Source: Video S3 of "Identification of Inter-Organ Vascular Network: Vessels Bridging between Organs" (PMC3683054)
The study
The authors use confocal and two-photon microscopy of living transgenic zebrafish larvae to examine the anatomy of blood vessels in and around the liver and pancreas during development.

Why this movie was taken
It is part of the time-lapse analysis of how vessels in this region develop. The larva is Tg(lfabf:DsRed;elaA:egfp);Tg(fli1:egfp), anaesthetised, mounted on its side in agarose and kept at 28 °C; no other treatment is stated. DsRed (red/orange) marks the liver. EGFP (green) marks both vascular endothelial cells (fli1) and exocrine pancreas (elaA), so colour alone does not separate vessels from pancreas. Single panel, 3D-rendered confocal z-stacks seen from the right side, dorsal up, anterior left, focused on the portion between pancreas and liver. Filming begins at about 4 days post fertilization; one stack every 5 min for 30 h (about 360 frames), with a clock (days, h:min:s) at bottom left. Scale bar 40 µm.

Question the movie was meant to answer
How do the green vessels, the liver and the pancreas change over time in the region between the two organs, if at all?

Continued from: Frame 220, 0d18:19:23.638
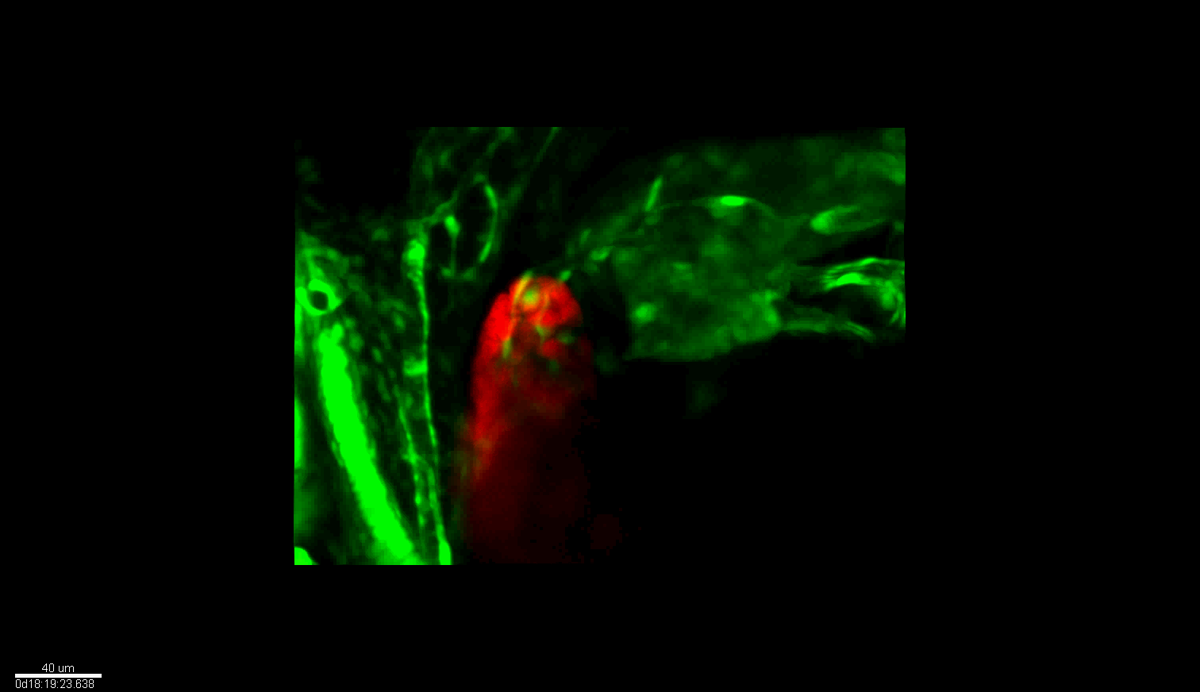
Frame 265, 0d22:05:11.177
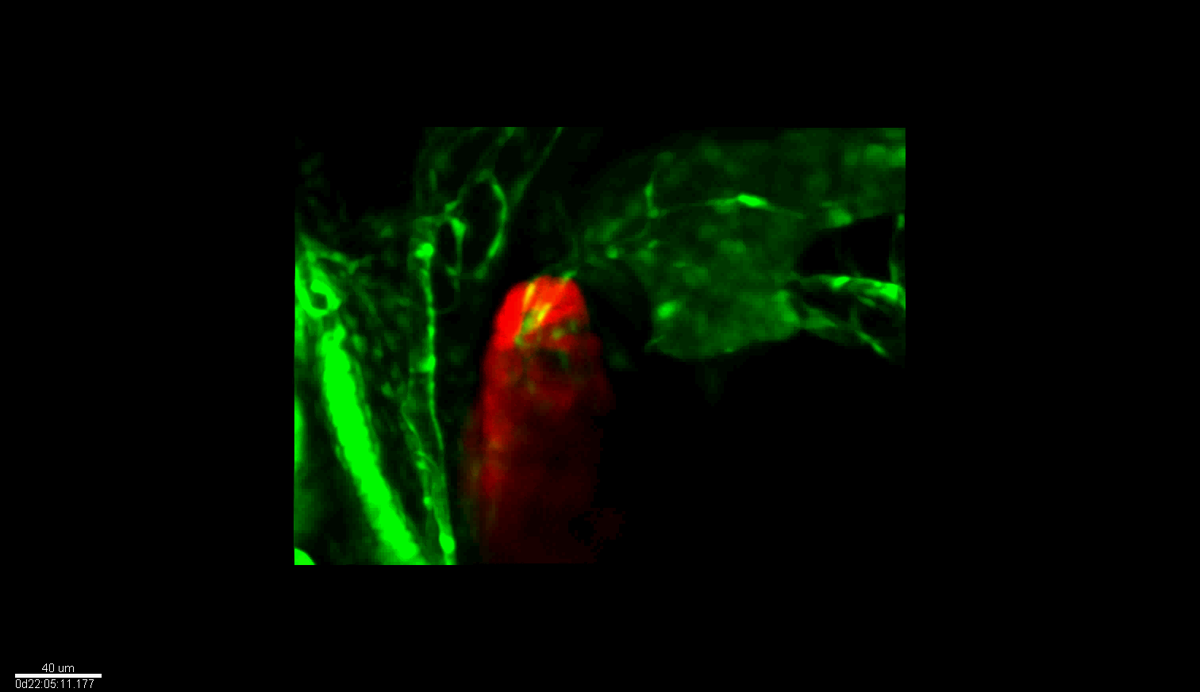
A fine endothelial sprout is now reaching ventrally in front of the liver. The filament below the vessel loop persists and carries a small knob or fork at its tip, as an exploring sprout would. A still thinner thread runs from the tip towards the descending vessel and is seen repeatedly from about 20 h, so first contact is likely. The neighbouring vessels keep their places, which makes a turning view a weaker explanation.

Inside the liver's dorsal tip, a rounded EGFP profile beside the existing strand persists for over an hour, then fades, and a second, roughly parallel strand becomes clear by the end. Sinusoids may be elongating or realigning between hepatocytes, but a vessel first seen end-on and then lengthwise would look similar. A faint strand still joins the tip to the anterior pancreas along the dorsal edge of the dark space between the organs, which widens slightly as the pancreas edge moves back.

The arch over the pancreas remains continuous and joins a clear branch point at its anterior end, so this is a durable vessel or endothelial process. Its swelling now moves only about as far as the gland and the posterior oval do, so the separation of the two has stopped. A thin thread again points towards the oval, so I cannot confirm that it detached.

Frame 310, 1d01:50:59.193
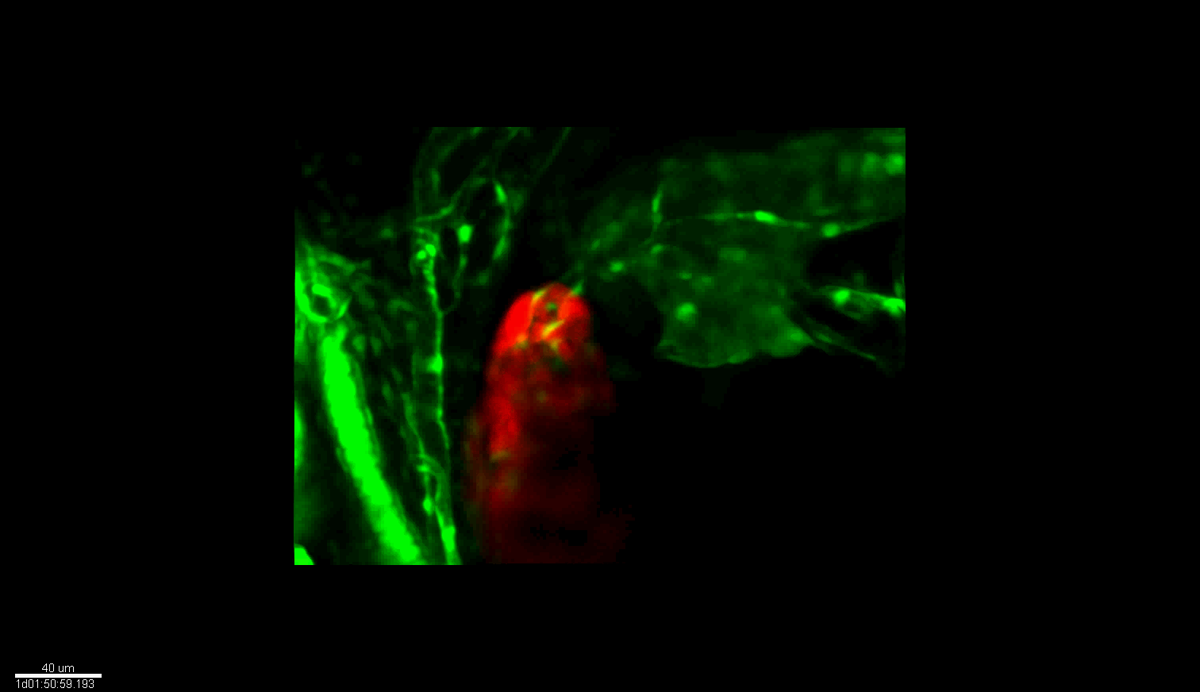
The endothelial sprout in front of the liver now becomes a lasting connection. The curved filament joins the descending vessel without a visible break from early in the interval, closing a new loop, and its faintest stretch gains about half again in brightness by the end. Fusion of the sprout with the vessel is the best reading, although a lumen is not visible. An older oblique link between this strand and the same vessel stays visible for most of the interval. At the end it has just come away from the strand and left a stub, which looks like pruning. In the zebrafish eye, a new sprout connection can likewise be followed by detachment of an older branch (PMC3795766).

Inside the liver's dorsal tip, two parallel strands border a DsRed-negative space that opens within about two hours; a rounded EGFP profile appears in it and remains. This resembles sinusoids joining around hepatocytes, or a cross-branch seen end-on, but turning could also reveal it.

A short strand stays attached to the tip, and faint, beaded signal continues to the anterior pancreas over the dark space, without showing a continuous lumen.

Over the pancreas, the swelling slides back posteriorly by about 11 µm while the oval stays put, so cell bodies still move along this lasting arch. A thin thread now reaches the oval, arguing against its earlier detachment.

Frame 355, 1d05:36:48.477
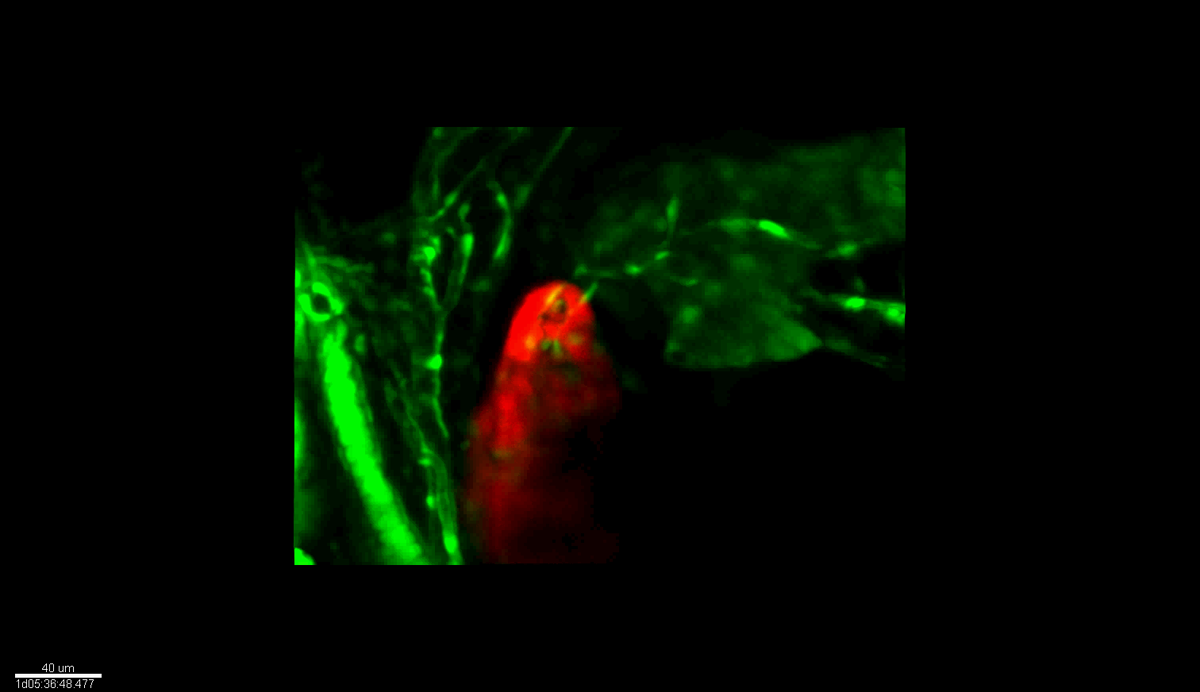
The new endothelial connection in front of the liver widens and probably opens into a tube. The old oblique link does not return, while the strand stays joined to the descending vessel and its lower part broadens from about 3 to 7 µm, resolving into paired walls in the last 90 min or so. Widening between two walls suggests a lumen, though flow is not shown. The rounded cell body at its dorsal end lengthens along it. Sprouting, fusion and loss of a neighbouring link have thus followed one another here over about half a day.

Between the liver's dorsal tip and the anterior pancreas, a bright swelling, probably a cell body, stays on the beaded path, and the thin segments around it join into a nearly continuous strand to the pancreatic branch point. The strand leaving the liver tip sharpens, but only dim signal fills the short interval between the two, so a bridging vessel is likely but its lumen unproven.

Inside the tip, the anterior strand persists while the posterior one shrinks within about two hours to two small spots in a V. The DsRed-negative space enlarges and dark seams extend from it. Sinusoids may be reshaping around hepatocytes, but turning could also replace a lengthwise view with a cross-section.

Over the pancreas, the arch persists and its swelling elongates.

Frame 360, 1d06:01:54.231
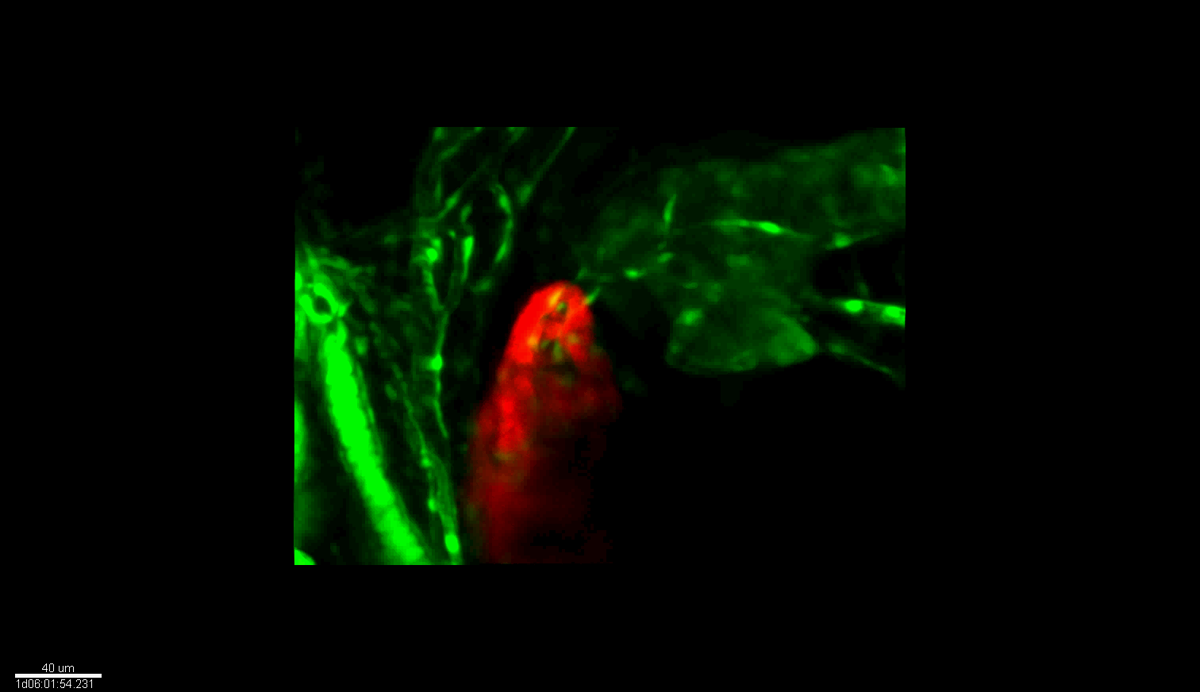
The vessels and both glands hold their arrangement through this last half hour, with no new sprouting, fusion or regression that I can confirm. The beaded path from the liver tip to the pancreas keeps its swelling and branch point, but the thin segments between them fade and only dim signal joins them to the liver. A bridging vessel is therefore still likely but unproven as a continuous, perfused tube. The swelling on the pancreatic arch stays slender and in place. In front of the liver, the new connection keeps its paired walls and its join to the descending vessel.

Inside the liver tip, the anterior strand persists, while the dark seams around the two ventral EGFP spots broaden slightly. Sinusoids shifting between hepatocytes could do this, as could a slight turn of the liver.

Across the 30 hours, the main vessels around both organs largely persist. The firmest remodelling is in front of the liver, where a sprout joined an existing vessel, an older link was lost and the new connection widened. On the pancreas and inside the liver, remodelling is plausible but harder to separate from tissue movement.

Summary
The liver and exocrine pancreas share a vascular bed. In zebrafish generally, gut and pancreatic blood drains through the liver's portal vessels and sinusoids. From about 4 days, both glands and their main vessels are already present, and most of that framework persists for 30 h. The visible changes lie in thin endothelial connections. The clearest is in front of the liver. A fine sprout extends from about 17 h 50 min, probably touches the descending vessel by about 20 h and is lastingly joined by about 22 to 23 h. An older link nearby is lost at about 26 h, and the new strand then widens to about 7 µm with paired walls. Over the pancreas, dorsal links fade by 3 h; a process from the posterior node becomes an arch with a swelling by about 15 h and lasts to the end. Strands behind the pancreas spread and bunch between stacks, probably from gut or body movement.

A strand leaves the liver tip from about 2 h, and from about 11 h faint signal joins it to the pancreas. Inside the tip, strands rearrange around a DsRed-negative space from 22 h onwards. The bright liver profile roughly doubles while pancreatic EGFP dims by about half, and both organs drift posteriorly, so growth, turning, bleaching and depth are hard to separate.

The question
The movie answers partly. Main vessels, liver and pancreas persist, while thin connections change. Between the organs, no bridge is visible at the start; segments near the liver tip reach the pancreas by 11 to 13 h, and a beaded path with a swelling is present at 30 h 02 min. A connecting vessel forming or becoming more visible is likely, but a continuous, perfused lumen is unproven. It runs along the dorsal edge of an unlabelled dark space that widens between the organs after about 16 h, possibly the gallbladder. Rolling, depth and the shared EGFP label limit the verdict on the pancreas. In front of the liver, sprouting followed by fusion and loss of an older link is well supported, because neighbouring vessels stay in view.

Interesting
1. The new connection in front of the liver widens after the older oblique link is lost. Flow may have shifted into the new path; in the zebrafish eye, a new sprout connection precedes detachment of an older branch (PMC3795766). Confidence is fairly high for fusion and low for the role of flow. A red-cell reporter with flow manipulation would test this.

2. The swelling on the pancreatic arch moves away from the posterior node, from about 20 to more than 40 µm in two hours, stops, then slides back by about 11 µm around 22 to 26 h. It may be an endothelial cell body migrating along a shared process. Confidence is moderate that it is a cell and low that the arch is new. A fli1 nuclear reporter with a separately coloured pancreas would test this.

3. A DsRed-negative space opens between EGFP strands in the liver tip after 22 h and enlarges, with dark seams by 30 h. It could be a widening sinusoid, a biliary structure or unlabelled cells. Confidence in its identity is low. Dye angiography plus a biliary marker would distinguish these.

